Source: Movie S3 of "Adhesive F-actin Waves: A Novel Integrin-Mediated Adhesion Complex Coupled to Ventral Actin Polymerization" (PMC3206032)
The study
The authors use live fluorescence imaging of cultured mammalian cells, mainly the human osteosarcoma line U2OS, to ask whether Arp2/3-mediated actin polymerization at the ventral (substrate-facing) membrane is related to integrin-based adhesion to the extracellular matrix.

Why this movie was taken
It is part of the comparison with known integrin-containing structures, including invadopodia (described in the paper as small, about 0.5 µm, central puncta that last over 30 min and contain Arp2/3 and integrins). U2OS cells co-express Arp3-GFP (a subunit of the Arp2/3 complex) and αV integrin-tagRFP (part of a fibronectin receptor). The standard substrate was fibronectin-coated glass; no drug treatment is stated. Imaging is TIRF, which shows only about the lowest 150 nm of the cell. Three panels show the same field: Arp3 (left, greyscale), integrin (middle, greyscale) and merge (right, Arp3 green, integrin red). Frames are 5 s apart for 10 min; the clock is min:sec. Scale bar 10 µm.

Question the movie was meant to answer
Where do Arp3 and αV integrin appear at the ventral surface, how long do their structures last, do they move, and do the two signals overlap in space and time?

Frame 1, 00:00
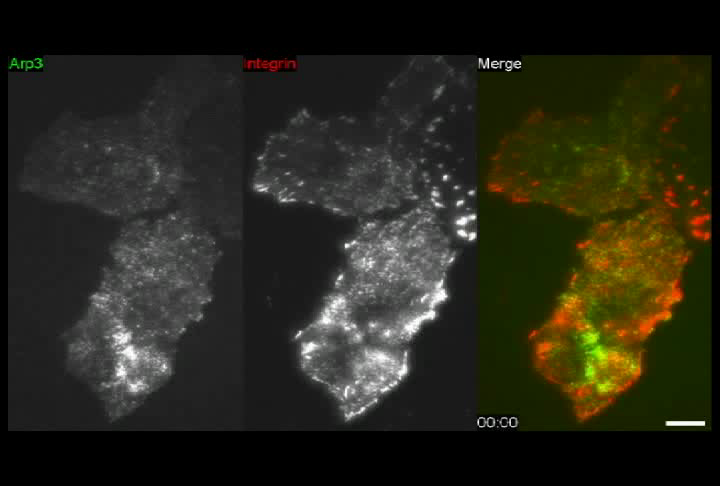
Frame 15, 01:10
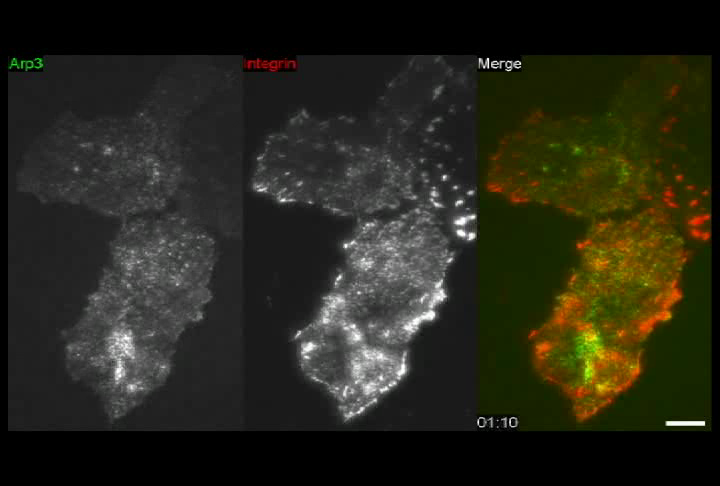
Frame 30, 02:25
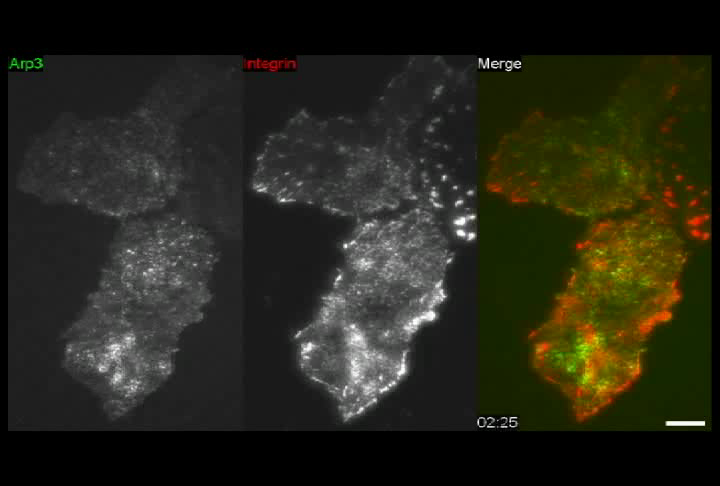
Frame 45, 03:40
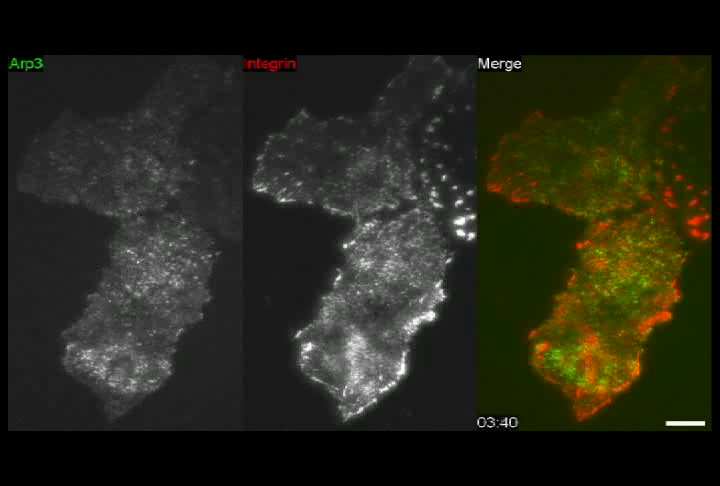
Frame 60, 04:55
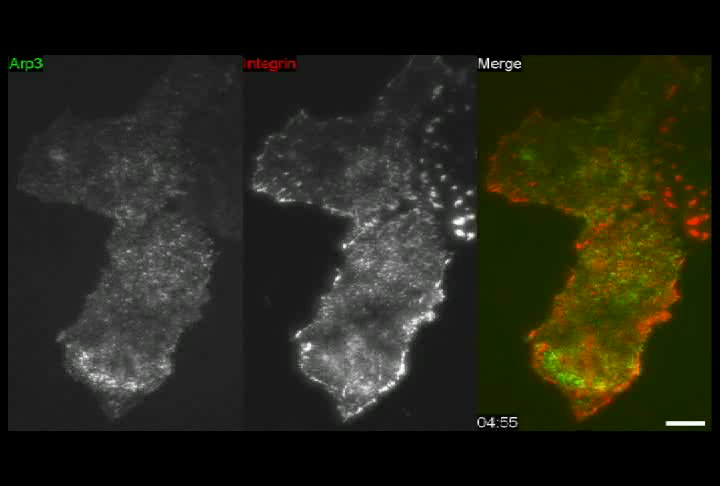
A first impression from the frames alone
Single transient Arp3 puncta repeat the Arp3-then-integrin order. Seen: a few isolated Arp3 puncta peak at about 00:50 to 01:20 and fade by about 02:25, and integrin at the same spots peaks 45 to 85 s after Arp3. The sequence therefore does not need a large travelling front. Inference: puncta may be the elementary unit from which large assemblies are built. Endocytic sites carrying integrin are an alternative, though in other work Arp2/3 bursts at clathrin sites usually last only tens of seconds and cargo arrives before actin, which is the opposite order.

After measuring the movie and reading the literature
Lone Arp3 spots are followed by integrin
In the upper field of one movie, small, nearly still spots of the actin-branching machinery at the cell's underside are followed, typically within one to two minutes, by adhesion receptors at the same place, the order the authors report for travelling waves.

The test most needed, a clathrin marker beside an adhesion adaptor at the spots, cannot be run on these files. The test of generality was run and failed: in the lower cell only 9 of 17 strictly isolated Arp3 events are followed by more integrin. The claim is therefore kept to the upper field of this movie.

There, a few Arp3 spots brighten in the first minute and a half and fade, and integrin brightens at the same places and lingers. The three best peak in integrin 30, 45 and 85 s after Arp3, and integrin half-falls 115-195 s later. A fourth shows no peak lag and a fifth almost no integrin. Exact lags depend on the filter: one measure puts P2's integrin rise 10 s before Arp3's.

Automatic detection takes away the choice of examples. Integrin rises at 15 of 15 strictly isolated bright events, at 10 of 10 without the hand-picked ones, and at 7 of 7 when nothing comparable lies within 5 um. Time-shifted and random-site controls never reach this in 1000 trials. Peak integrin is later in 14 of 15, half-rise in 13 of 15. Spots move about half a micrometre or less over 40 s. The channels correlate best at 45-60 s, not at zero, which argues against bleed-through.

In Movie S1, with F-actin instead of Arp3, 30 of 40 isolated spots are followed by integrin, although the median gain is small.

The source paper plots the same order for travelling waves (Fig 6). Of the puncta it says, citing this movie, that they did not directly co-localise with integrins. Fig S4G, its other Arp3-plus-integrin panel, is a still of focal adhesions. So the order is known; its occurrence at isolated, nearly still spots is not reported in what I read, and the delayed arrival qualifies that sentence without contradicting poor overlap at one moment.

The likeliest reading is a small, non-travelling version of the adhesive actin wave. Dendritic-cell podosomes also begin with an actin core and then gather integrin, so the order at a punctum is not new in general. Clathrin plaques holding alphaV integrin remain a live rival. Seen: sequence and place, in one field. Inferred: that these are adhesions. Untested: cause, and whether waves are assembled from such spots.

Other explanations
1. Clathrin plaques or endocytic sites carrying alphaV (about 20%). For: integrin beta5 localises to pits and plaques, and N-WASP/Arp2/3 regulates plaques (PMC5511353); P2 has integrin beforehand. Against: at P1-P3 integrin outlasts Arp3 by 2-3 min, unlike departing cargo; Dynasore did not reduce integrin waves, but isolated puncta were not scored. A plaque growing after an actin burst is not excluded.
2. Podosome or invadopodium precursors that fail to mature (about 10%). For: dendritic-cell podosomes start with an actin core, then gather integrin (PMC3998073). Against: no ring visible at this resolution; the paper saw no podosomes in U2OS.
3. Bleed-through, shared TIRF height change or compression (under 5%). Against: low zero-lag correlation, centred gain, failed controls. The paper's IRM shows closer contact when integrin appears, so later approach of the membrane may add to the integrin signal.
4. Wave texture. Applies to many lower-cell events and probably explains the null there; unlikely for the upper set, which survives 5 um isolation (7/7).

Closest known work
Nearest: PMC3206032 (source, opened). Same proteins and order, but for travelling waves. What is left as new is the delayed integrin gain at isolated, nearly still puncta in Movie S3, counted in one field.
PMC3998073 (opened in passages): dendritic-cell podosomes; actin core first, then integrins and associated proteins. Same order at a punctum; differs in cell type, ring and stability.
PMC5708734 (opened in passages): Arp2/3-dependent submicron cortical actin clusters in NRK cells that recruit podosomal proteins; no integrin timing in the passages read.
PMC5511353 (opened in passages): N-WASP/Arp2/3-controlled clathrin plaques with integrin beta5; no Arp-then-integrin timing in the passages read.
PMC10225744 and PMC4370635 (abstracts only): reticular adhesions at flat clathrin lattices; ventral actin rosettes that expand as waves.

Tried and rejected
Generality to the lower cell: tested and failed (9/17).
Bleed-through and common height change: rejected as main cause.
Keyframe steps: present, but not the source of the P1 and P2 rises.
Hand-picked spots: effect persists without them, 10/10.
Truncated pre-window for early events: effect persists in the 11 with a full window.
A nearby front: effect persists at 4 and 5 um isolation.
Late patch at x50,y153 as a wave seed: fixed-point fit uninformative, although automatic detection finds a spot nearby at x58,y157 with integrin +14.0; seeding not claimed.
Reverse alignment on 80 upper-field integrin peaks: Arp3 is highest 75 s before, consistent.

